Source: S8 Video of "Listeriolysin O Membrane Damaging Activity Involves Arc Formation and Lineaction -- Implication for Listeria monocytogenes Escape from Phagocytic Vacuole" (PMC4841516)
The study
The authors use high-speed atomic force microscopy (HS-AFM) to film purified listeriolysin O (LLO), a cholesterol-dependent toxin of Listeria monocytogenes, on artificial lipid membranes, and test how membrane cholesterol and pH affect what it does. No cells are present.

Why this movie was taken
It is one of a series with 0, 10, 20 or 40 mol% cholesterol; this is 20 mol% (DOPC:cholesterol 4:1). Patches of lipid bilayer lie on flat mica, so bare mica can also be in view. LLO is at 500 nM in 20 mM MES, pH 5.6, 100 mM NaCl, 1 mM EDTA, at room temperature. There is no fluorescent marker: colour shows surface height, dark being low and bright being high, with a full colour scale of 13 nm. Single panel, 600 nm wide (about 2 nm per pixel), one image every 3 s. No clock, scale bar or labels are printed, and the moment of toxin addition is not marked.

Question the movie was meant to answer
At this cholesterol level, what do the toxin and the membrane do over time, and where in the field?

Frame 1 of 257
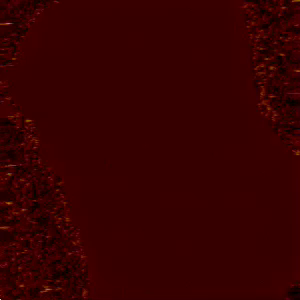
Listeriolysin O is secreted as a soluble monomer that binds membrane cholesterol through its C-terminal domain 4. Work on this toxin family shows that bound monomers diffuse and join side by side into arcs and rings, standing roughly 10 nm above the bilayer as prepores. They then collapse by several nanometres as domain 3 unfolds into β-hairpins that pierce the membrane. Incomplete arcs can also perforate, with lipid forming the rest of the pore edge. *Listeria* uses this activity to escape the acidified phagosome, which pH 5.6 mimics. The experiment asks whether one cholesterol per four DOPC supports binding, assembly and insertion, and how the membrane responds.

At present the membrane is probably intact and without assembled toxin. The broad, smooth region is most likely a fluid bilayer. The speckled, streaky flanks, and perhaps the small low spot at one corner, are probably mica already carrying adsorbed toxin, not bare mica. In the cholesterol-free companion movie, mica starts nearly bare and well below the bilayer, then gains a similar speckled layer until it stands slightly above it; here the flanks are on average level with the smooth region from the first scan. Toxin may therefore have been present before filming, although image levelling could hide a height step. No arcs, rings or standing oligomers are resolved on the smooth region, but mobile toxin could already be there, too fast to image.

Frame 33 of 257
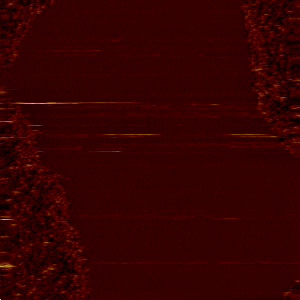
The membrane patch still carries no resolvable toxin assembly after about 96 s. If the smooth region is bilayer, as I still think likely, it stays level and its borders hold position, so lipid is neither dissolving nor visibly spreading. No arc, ring or pit persists.

What is new is brief contacts over the smooth surface: bright streaks one or a few scan lines thick that appear at different places each time and leave nothing behind. The first scan has none, a few appear within the next seconds, and they then come and go, remaining rare; the strongest scan is at about 87 s. They probably reflect LLO moving faster than the tip can image. Mobile prepores of related toxins look like such streaks at room temperature [PMC4381977], and comparable spike-like noise precedes visible arcs in streptolysin O [PMC9884259]. The cholesterol-free bilayer in the companion movie shows almost none. Loose lipid, protein on the tip or feedback noise could still contribute. Local density may be too low to nucleate stable oligomers. The speckled flanks keep flickering without net change.

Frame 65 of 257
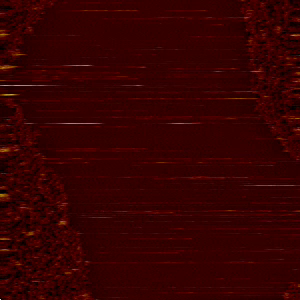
Mobile material is probably becoming more abundant over the membrane patch by about 192 s, but the toxin has not visibly assembled. Brief contacts cover about four times as much surface, on average, as in the first 96 s. They come in bursts: the largest is near 123 s, they almost disappear near 144 s, and from about 180 s they stay frequent and scattered across the whole patch. That would fit LLO monomers or small oligomers binding cholesterol and diffusing, with encounters still too short-lived to nucleate a stable arc.

The brightest streaks run for tens of nanometres, often within a single scan line of about 10 ms. An LLO monomer is only about 10 nm long, so the tip is probably dragging or chasing loose molecules, or losing contact. Some streaks cross onto the speckled flanks, so they do not prove cholesterol-specific binding here.

The presumed bilayer stays level, with stable borders and no lasting pit, so neither perforation nor lipid loss is visible.

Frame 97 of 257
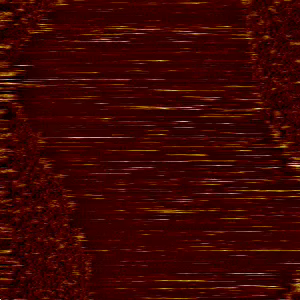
The amount of mobile material over the membrane patch rises in bursts through the second half of this interval and surges near its end. Contacts are sparse and variable until about 255 s, almost vanishing from the upper patch near 225 s. They increase in several scans from 258 s and by 276–288 s cover nearly the whole smooth region, many of them tall, although individual scans still fall back. If this is LLO, binding to cholesterol may now be keeping many more monomers or small oligomers at the surface. However, each contact is still only one or two scan lines thick, so no arc or ring is resolved. A fine ripple, with finer grain on the flanks, appears around 246–255 s but has faded before the surge, so altered feedback explains the surge poorly; a contaminated tip remains possible.

Tall spots also become more common along the borders, and one recurs at nearly the same place from about 255 s. Protein may be lodging at exposed bilayer edges, but this could also be tip overshoot at the step. The borders hold position, and no lasting pit shows perforation.

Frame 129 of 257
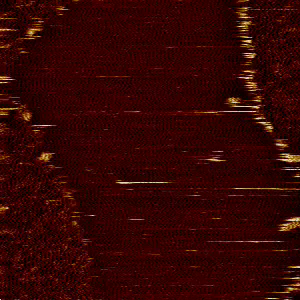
Tall material is now staying put along the membrane patch's borders, the first persistent structure in this movie and probably LLO oligomers lodged at exposed bilayer edges. One border carries a broken tall rim from about 300–310 s that looks more complete by 336–369 s. A compact body roughly 25 nm across sits just inside it from about 330 s. On the opposite border one body shows on and off from about 306 s, and two hold position from about 342 s. Persistence of these bodies makes tip overshoot alone an unlikely explanation. Part of the rim's apparent filling, however, coincides with a stronger feedback ripple from 336 s and may be sharper tracking, not added toxin. Loosely packed lipid at an edge could favour protein insertion, and bound protein could shield the rim, lowering line tension.

Mobile contacts peak near 303–306 s, almost vanish at 318 s, partly recover, then become sparse by 375–384 s, so the earlier surge was not steady accumulation. Capture at edges could deplete mobile toxin, but the feedback change may also contribute. No arc shape or definite pore is resolved in the interior, and the main borders have not clearly retreated.

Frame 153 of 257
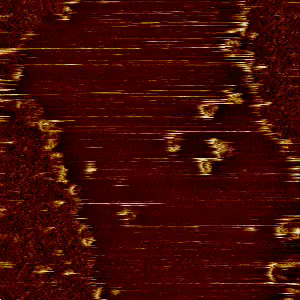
LLO is probably now nucleating stable oligomers within the membrane patch as well as at its edges. The first lasting interior body appears by 399 s, looks hollow at 402 s and keeps its site through 456 s. Several more appear between about 408 and 426 s and also stay, so they can no longer diffuse freely. One changes from an elongated cluster into a hollow, nearly closed outline about 40 nm across, and a neighbouring cluster gains a second loop. This fits side-by-side recruitment of monomers into arcs or rings, or small arcs joining. Tracking is poor from about 405 to 414 s, which dims the border rim and suppresses streaks, but the first body precedes it, so better tracking does not explain the onset.

Streaks dip again at 444 s but return strongly by 456 s, weakening my suggestion that edge capture depleted mobile toxin. Interior assembly favours the smooth surface being bilayer, although small bodies also settle on one flank.

Bodies multiply along the borders, and a wide C-shaped arc encloses a low area beside one edge. That could be an arc-lined pore, but low areas beside tall bodies may be scanning artefacts, so insertion remains unproven.

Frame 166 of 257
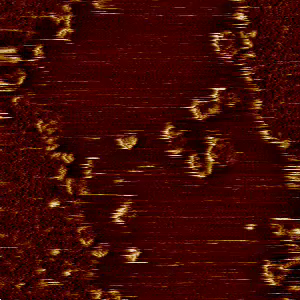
LLO assemblies are now probably opening the bilayer, with incomplete arcs lining holes that widen. Between 456 and 495 s, a compact body beside one border becomes a hollow outline by about 468 s, then a C-shaped arc roughly 55 nm across. The nearly closed outline noted earlier widens to a similar span and opens on one side, while two neighbouring clusters join into a longer curved wall.

Inside or beside several arcs, the surface takes on the same speckle as the flanks, first on the open side of the two neighbouring clusters. This is the best evidence so far that the smooth surface is bilayer and that lipid is gone from these areas, so shadowing alone no longer explains them. In the close-up companion movie of membrane disruption, a similar speckled area also widens within smooth bilayer. Little drop in height is seen, probably because toxin quickly coats the exposed mica, as it does in the cholesterol-free companion, although tall walls could also hide a far rim. Arcs may lower line tension at the lipid edge, letting holes grow by recruiting monomers or merging arcs.

Nucleation continues: two new bodies settle in the interior from about 474 and 483 s. The long borders mostly hold, with possible local retreat.

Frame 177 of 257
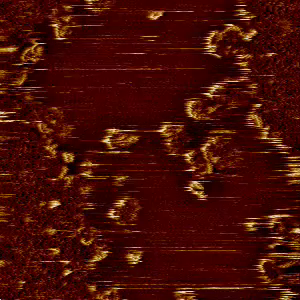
LLO-lined holes are widening and one has probably broken through to the membrane's edge, so damage now spreads by growth and merging as well as by new nucleation. The C-shaped arc beside one border goes from about 50 to over 80 nm across by 501 s, mostly by linking with a hooked segment of the border rim, and then changes little, reaching roughly 90 nm by 528 s. Stepwise joining of arcs fits this better than steady monomer addition. Later in the interval the border strip behind it gives way to the flank's speckle. Another interior wall extends toward the same border. Two interior clusters repeat the sequence from compact to open: one becomes a hollow outline about 65 nm long, the other a C around a speckled area.

This strengthens the case that lipid is being lost. The main outer borders show no matching advance to take up the displaced lipid, so some has probably left the surface, perhaps with toxin. Arcs likely stabilise each new edge, although tall walls favouring the same side in several holes may partly reflect scan direction.

Nucleation is quicker than widening: a new interior body is absent at 522 s, present at 525 s and clear at 528 s. Prepore collapse itself is not resolved.

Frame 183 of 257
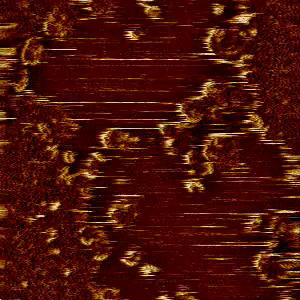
LLO is still nucleating while one large hole widens, so assembly and membrane loss are running side by side at different rates. The arc-lined wall facing the intact interior moves outward by about 20 nm between 528 and 546 s and connects more fully with its neighbouring segment. Its advance is local, since a curved wall just below barely shifts. Behind it, the flank's speckle now reaches almost to the wall, so another breakthrough to the patch edge is probable, leaving tall material standing along the old border. Lipid may detach with toxin at this edge, or monomers and arcs may join and lengthen it.

New bodies settle within about 50 nm of two older interior assemblies by roughly 534 s and persist. They could be seeded by defects around existing pores or released from them, but two cases could be chance. The lower older assembly then opens into a hollow outline about 40 nm across, repeating the compact-to-open sequence. Mobile contacts also strengthen by 546 s, so material available for assembly has probably not run out.

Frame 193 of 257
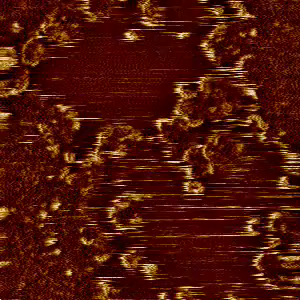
LLO-lined damage is now growing in abrupt steps as well as by gradual widening. The wall of the large hole changes little until about 570 s. By 576 s a new angular loop projects roughly 40 nm into intact bilayer, enclosing a low area that is continuous with the hole. That suggests a whole arc or a patch of weakened lipid opened at once, not monomer-by-monomer extension. Small bodies inside the hole could be toxin, perhaps with lipid, left on mica.

The body that settled beside an older assembly by 534 s is an irregular cluster until about 561 s, then a closed ring roughly 40 by 30 nm by 567 s that persists. Rings and expanding arcs therefore coexist, and closing the oligomer may limit further widening. A prepore and an inserted pore still cannot be told apart.

The hollow assembly between the patch's two halves widens and links with border assemblies, so the lipid bridge is narrowing. Another interior body appears by about 567 s, so nucleation continues. Mobile contacts remain uneven, fewer in the upper half.

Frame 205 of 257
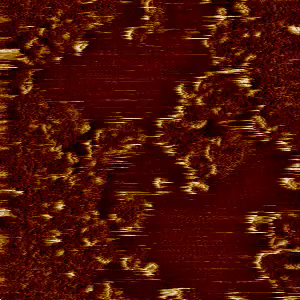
LLO assemblies are still remodelling after they close, and the bilayer is losing ground along its borders. The ring that stood closed at 567 s persists until about 594 s, then loses its outline and is an open arc by 603–612 s. This contradicts my suggestion that closure limits further change; oligomers of the related streptolysin O also dissociate and rejoin [PMC9884259].

Compact bodies keep opening: one beside the opposite border becomes hollow and joins its neighbour. On the other side, two large curved walls lose height in place, the first by about 600 s and the second, less completely, by 606–612 s, leaving speckle, a low rim and scattered bodies. Toxin may have detached or broken up, but arcs collapsing into inserted pores are as likely: in the close-up companion of that transition, tall arcs fade within seconds to faint speckle at the same site. A nearby interior hole widens by roughly 20 nm and merges with the flank.

Another hole meets smooth bilayer with at most a low rim on one side, fitting an arc-and-lipid pore or an inserted arc too low to stand out.

The large hole's wall and the lipid bridge mostly hold. A new interior body persists from about 594 s, even as mobile contacts become sparse.

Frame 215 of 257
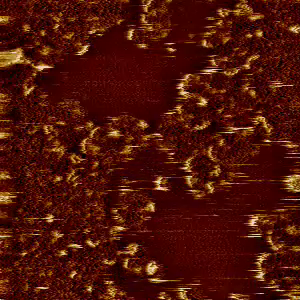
LLO holes are now joining into continuous gaps, so the bilayer is being lost mainly by merging of damage already made. The large hole's upper curved wall, intact at 612 s, breaks up between about 618 and 627 s. Speckle then runs from the hole to the outer flank, leaving short arcs and scattered bodies, probably toxin retained after the lipid left. Near the opposite lower border, the wall between two edge holes shortens and becomes patchy after about 627 s, but its root is still there at 642 s.

The hole that meets smooth bilayer without a tall wall spreads about 25–30 nm, mostly by 621 s. Bare lipid edges may be retreating, perhaps because toxin has extracted or destabilised lipid. Inserted arcs could equally line this edge, however: in the close-up companion movie of membrane disruption, a speckled hole grows inside smooth bilayer behind only a faint low rim.

A compact loop beside this hole, nearly closed around 621 s, then splits open, so closed assemblies remain changeable. The upper interior hole also widens. The lipid bridge persists but is thin, while mobile contacts become sparse over the upper patch.

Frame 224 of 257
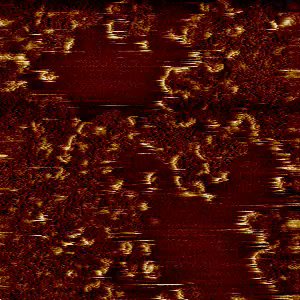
LLO is still settling and remodelling at the remaining bilayer's margins, but membrane loss has slowed to roughly half the rate of the preceding minutes. Between 642 and 669 s most walls keep their places relative to one another; the apparent shift of the upper borders by 30 nm or more is mainly stage drift, not retreat.

A short arc by the opposite border of the lower patch is nearly straight at 654 s, hooked at 657–660 s, more open at 663 s, almost closed at 666 s, then wider and open at 669 s. This supports arcs bending, joining or parting after assembly, reversibly within one or two scans, although a single scan cannot establish closure.

Nucleation persists: a body joins the paired walls near mid-field from about 651 s, and others appear in the narrow end of the upper patch and at the lower patch's margin by about 660 s. The lipid bridge has probably failed, since speckle now fills much of it, though poor tracking there leaves doubt. Few mobile contacts remain over open bilayer, so growth may increasingly depend on rearranging bound toxin.

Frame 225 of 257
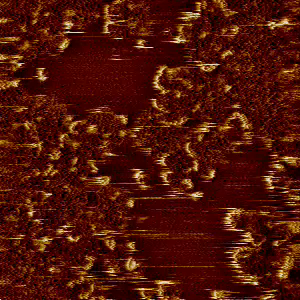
The LLO assemblies and the remaining bilayer show no clear change in the 3 s to 672 s. Walls, bodies and smooth membrane move together, by roughly 10 nm near the start of the scan and about 40 nm near its end. This is drift during the scan, so the lower patch's border has not advanced, and the tall body now beyond its curved walls has probably just entered view.

The open arc at the lower patch's border stays open, and its larger neighbour keeps its curvature, so these are stable on this timescale, as expected if oligomers are anchored at lipid edges. The wall closing the base of the paired mid-field arcs looks less complete, but streaking there prevents calling it a break. Speckle still separates the upper and lower patches, modestly supporting failure of the lipid bridge. Few mobile contacts cross the open bilayer, and no new body is convincing.

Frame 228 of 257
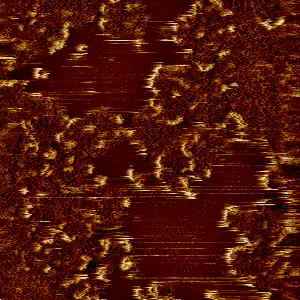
LLO is still reaching the remaining bilayer between 672 and 681 s, and assembled toxin keeps adjusting its shape without a clear new loss of membrane. Brief contacts become more frequent over the upper patch, so their recent scarcity did not mean that mobile toxin had run out. A compact cluster appears mid-patch at 678 s and is gone by 681 s, when another lies about 70 nm away beside the upper border. One diffusing oligomer could explain both, but two separate landings are equally possible, and neither is yet a stable nucleus.

The two wall segments between the upper patch and the large hole look more continuous by 678–681 s, perhaps because arcs are joining, though drift and streaking alter their apparent shape. The other border arcs largely persist. Smooth lipid between the two patches is now clearly resolved, separated from the upper patch by speckle, so part of the former bridge survives even though that connection has probably failed.

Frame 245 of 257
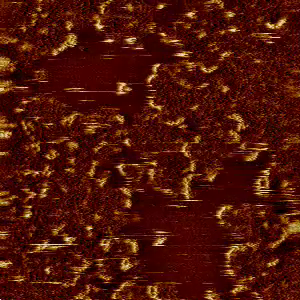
LLO is still nucleating in the remaining bilayer while membrane is lost again at several margins, so the slowdown around 642–669 s was not a plateau. The smooth remnant between the two patches shrinks sharply by about 690 s and is mostly replaced by speckle by 714 s, though a small smooth piece remains. The side lobe of the lower patch also retreats from its upper border, where a thin wall breaks up and a compact body remains from about 702 s. The upper patch's neck narrows too. Narrow remnants have much edge for little area, so toxin attack or edge retreat from both sides probably removes them first.

Two interior bodies now hold their sites: one in the lower patch from about 690 s, and one near the upper patch's wall from 699 s. The latter changes from a streaked cluster to a C by about 717 s and a hollow outline about 30 nm across at 723 s, then looks open by 732 s, though no widening hole is clear. Mid-field wall segments also appear more continuous, probably by arcs joining.

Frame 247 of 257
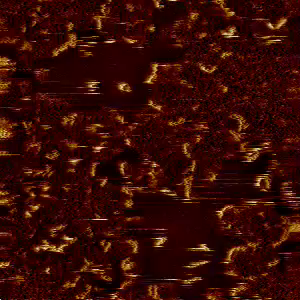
LLO is still landing on the remaining bilayer and probably forming new clusters there, with no convincing membrane loss in these 6 s. A compact body appears near the upper patch's lower margin at 735 s. At 738 s that site is empty and a streaked body lies about 30 nm away, fitting one slowly diffusing oligomer or two separate landings. Three elongated clusters also appear on the lower patch near its arc-lined border by 738 s, probably oligomers still moving during the scan, so none is yet a stable nucleus.

The older body near the upper patch's wall stays anchored and goes from open to an almost closed outline about 25 nm across. The bilayer around it remains smooth, so this may be a prepore or a small pore; height does not distinguish them here.

The adjoining wall looks nearly continuous at 735 s but has a gap at 738 s, and a curved body at the patch's upper corner is equally brief, suggesting loosely held border toxin. The general darkening at 738 s is probably a height offset, not membrane thinning.

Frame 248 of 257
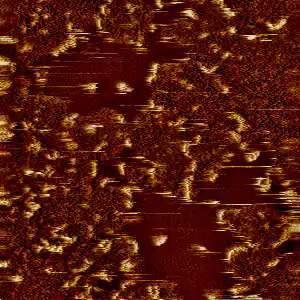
LLO is still sorting into clusters that stay and clusters that leave, with no clear membrane loss in the 3 s to 741 s. Of the three elongated clusters on the lower patch, only the uppermost is still there, within about 10 nm of its former position. The other two have gone, probably by diffusing away or detaching before they were anchored. The streaked body on the upper patch has also stayed within a few nanometres, so it is a better candidate nucleus than it was at 738 s, although two scans cannot establish anchoring.

The older upper-patch body keeps its site, but its nearly closed outline now looks filled. Blurred tracking is as likely as a change of shape. At the side lobe's upper margin, a streaked cluster becomes a compact curved body, perhaps as toxin settles. The main border arcs and the gap in the upper patch's wall persist. Overall brightness has recovered, supporting a height offset rather than thinning at 738 s.

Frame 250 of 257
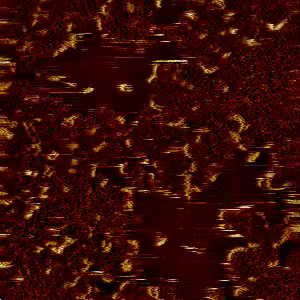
LLO keeps rearranging assemblies already held at the bilayer, with no convincing membrane loss in the 6 s to 747 s. The streaked upper-patch body remains within about 10 nm of its site through both new scans. Four successive sightings now make it a probable anchored nucleus, although it has not formed a clear arc. The lower-patch cluster also keeps its place but stays streaked and changes outline, fitting a small oligomer that is tethered yet still shifting under the tip.

The older upper-patch body looks hollow and open again at 747 s, so its filled appearance was probably blurred tracking. On the side lobe's far border, a looped assembly opens by 747 s into a short wall and a hooked arc whose foot extends outward, consistent with arcs parting or rejoining.

Small bodies near the upper patch's outer margin appear only at 747 s, so they may be brief landings. The main border arcs and the gap in the upper patch's wall persist. The darkening again resembles a height offset, not thinning.

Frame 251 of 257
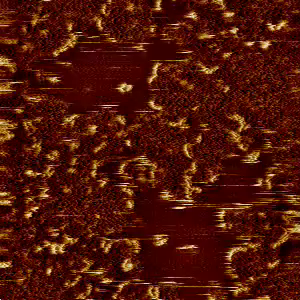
An LLO cluster that has held its site on the bilayer for several scans abruptly loses its height, and this may be prepore collapse. The streaked upper-patch body, tall at 738–747 s, is reduced at 750 s to a faint trace at exactly the same place. In the close-up companion movie of the prepore-to-pore transition, tall arcs likewise fade in place to faint speckle, so this cluster may have inserted without opening a visible hole. The alternative is that it detached, or the tip pushed it off, leaving residual toxin or a small defect. Pores of the related streptolysin O still stand 6–8 nm high [PMC9884259], so a nearly level trace does not settle it.

The older body near the upper patch's wall and the older one in the lower patch both remain tall. The lower-patch cluster is more compact, roughly 10 nm from its former position, and could be settling or still sliding. A body is also still present near the upper patch's outer end, where small bodies first landed at 747 s.

At the side lobe's far border, the hooked arc loses its outward foot, suggesting that loosely held segments come away. A compact body now sits on the lower patch's upper margin, and arcs beside it trace a more continuous arch around speckle, perhaps by joining, although clearer tracking could explain this. The patch borders show no convincing retreat.

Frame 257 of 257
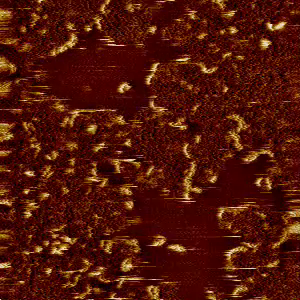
LLO still moves on the remaining bilayer as oligomers that hop between temporary resting sites, while most stable assemblies barely change. The lower-patch cluster shifts about 25 nm by 753 s and stays through 759 s. By 762 s that site is empty and a compact body sits about 40 nm beyond it, beside the older anchored body, through 768 s. One hopping oligomer explains this best, though replacement is possible; the two have not fused.

The faint trace at the vanished upper-patch body's site stays fixed through 768 s, about 20 nm across and much lower than the original body. Because it neither drifts nor fades while mobile toxin nearby does, it fits an inserted pore or a small lasting defect better than toxin that simply left; it has not widened. The older upper-patch body stays tall and C-shaped without a widening hole, so an arc need not soon destroy surrounding membrane.

At the narrow outer end of the upper patch, a body that held its place from about 753 to 762 s is gone by 765 s without leaving a clear trace, so it probably diffused away or detached. The bilayer may retreat slightly there, but streaks blur that edge.

The arch near the lower patch breaks down to a short segment. At the end, two patches survive amid toxin-coated mica and retained arcs.

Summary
Listeriolysin O binds cholesterol, assembles on the bilayer into arcs and a few rings, and here goes on to break the membrane apart. For about 270 s the smooth patch, bilayer, stays intact beneath fluctuating streaks that are probably mobile toxin; the cholesterol-free companion movie shows almost none. Tall material holds along the patch borders from about 300–340 s, and compact bodies hold interior sites from 399 s. Several then change from compact to hollow to C-shaped. From about 456–468 s enclosed areas take on the flank's speckle, probably mica that toxin coats as soon as lipid leaves. Arc-bordered holes widen, join each other, often in steps, and break through to the patch edges, fastest at about 480–640 s. Loss then slows to roughly half but continues, removing narrow remnants at 690–714 s. Smooth membrane falls from roughly three-quarters of the field to about a fifth by 768 s, averaging about 600 nm²/s from 456 s. Two patches survive amid retained toxin. Nucleation, opening and edge loss overlap; they are not separate stages.

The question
Largely answered. At 20 mol% cholesterol, toxin gathers first at bilayer borders (frames 101–129), then in the interior (frames 134–153). Bilayer is lost where arcs open and at their junctions with borders (frames 157–215), leaving two patches (frames 245–257). So this level supports assembly and extensive membrane removal, not just discrete ring pores. The series fits a cholesterol dependence: at 0 mol% the bilayer border holds and no arcs form; at 10 mol% speckle replaces the bilayer from its borders; at 40 mol% arcs and rings are dense from the first scan. The authors' captions give 300 and 1200 nm²/s at 10 and 40 mol%, either side of the rate here. These are single movies, so replicates are needed. Prepore collapse is not clearly resolved; one fading body is a candidate. The lag cannot be timed, because toxin addition is unmarked and the flanks may already carry toxin at the start.

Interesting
1. Borders hold toxin about a minute or more before the interior does. Loose lipid packing at edges may favour capture or insertion. Moderately sure, though rim brightness also follows feedback quality. Test: compare edge-free bilayers with patches of differing perimeter, scoring nucleation per length and area.

2. Assemblies of similar shape have different fates. A closed ring (567–594 s) reopens, many arcs widen into holes, one upper-patch body stays tall from 699 to 768 s with no hole, and a neighbour drops at 750 s to a fixed faint trace, as arcs do in the companion prepore-to-pore movie. Confident about the fates, unsure whether the drop is insertion. Test: calibrated height tracking with a disulphide-locked prepore mutant, and toxin washout.

3. Lipid disappears without matching outward spread of the patch, while tall bodies remain on mica. In suilysin, perforation ejects lipid [PMC4381977], and the same may happen here; lipid could also leave the field or detach under the tip. Loss is fairly certain, its route a guess. Test: fluorescent lipid and toxin, a supernatant lipid assay, and unscanned control areas.

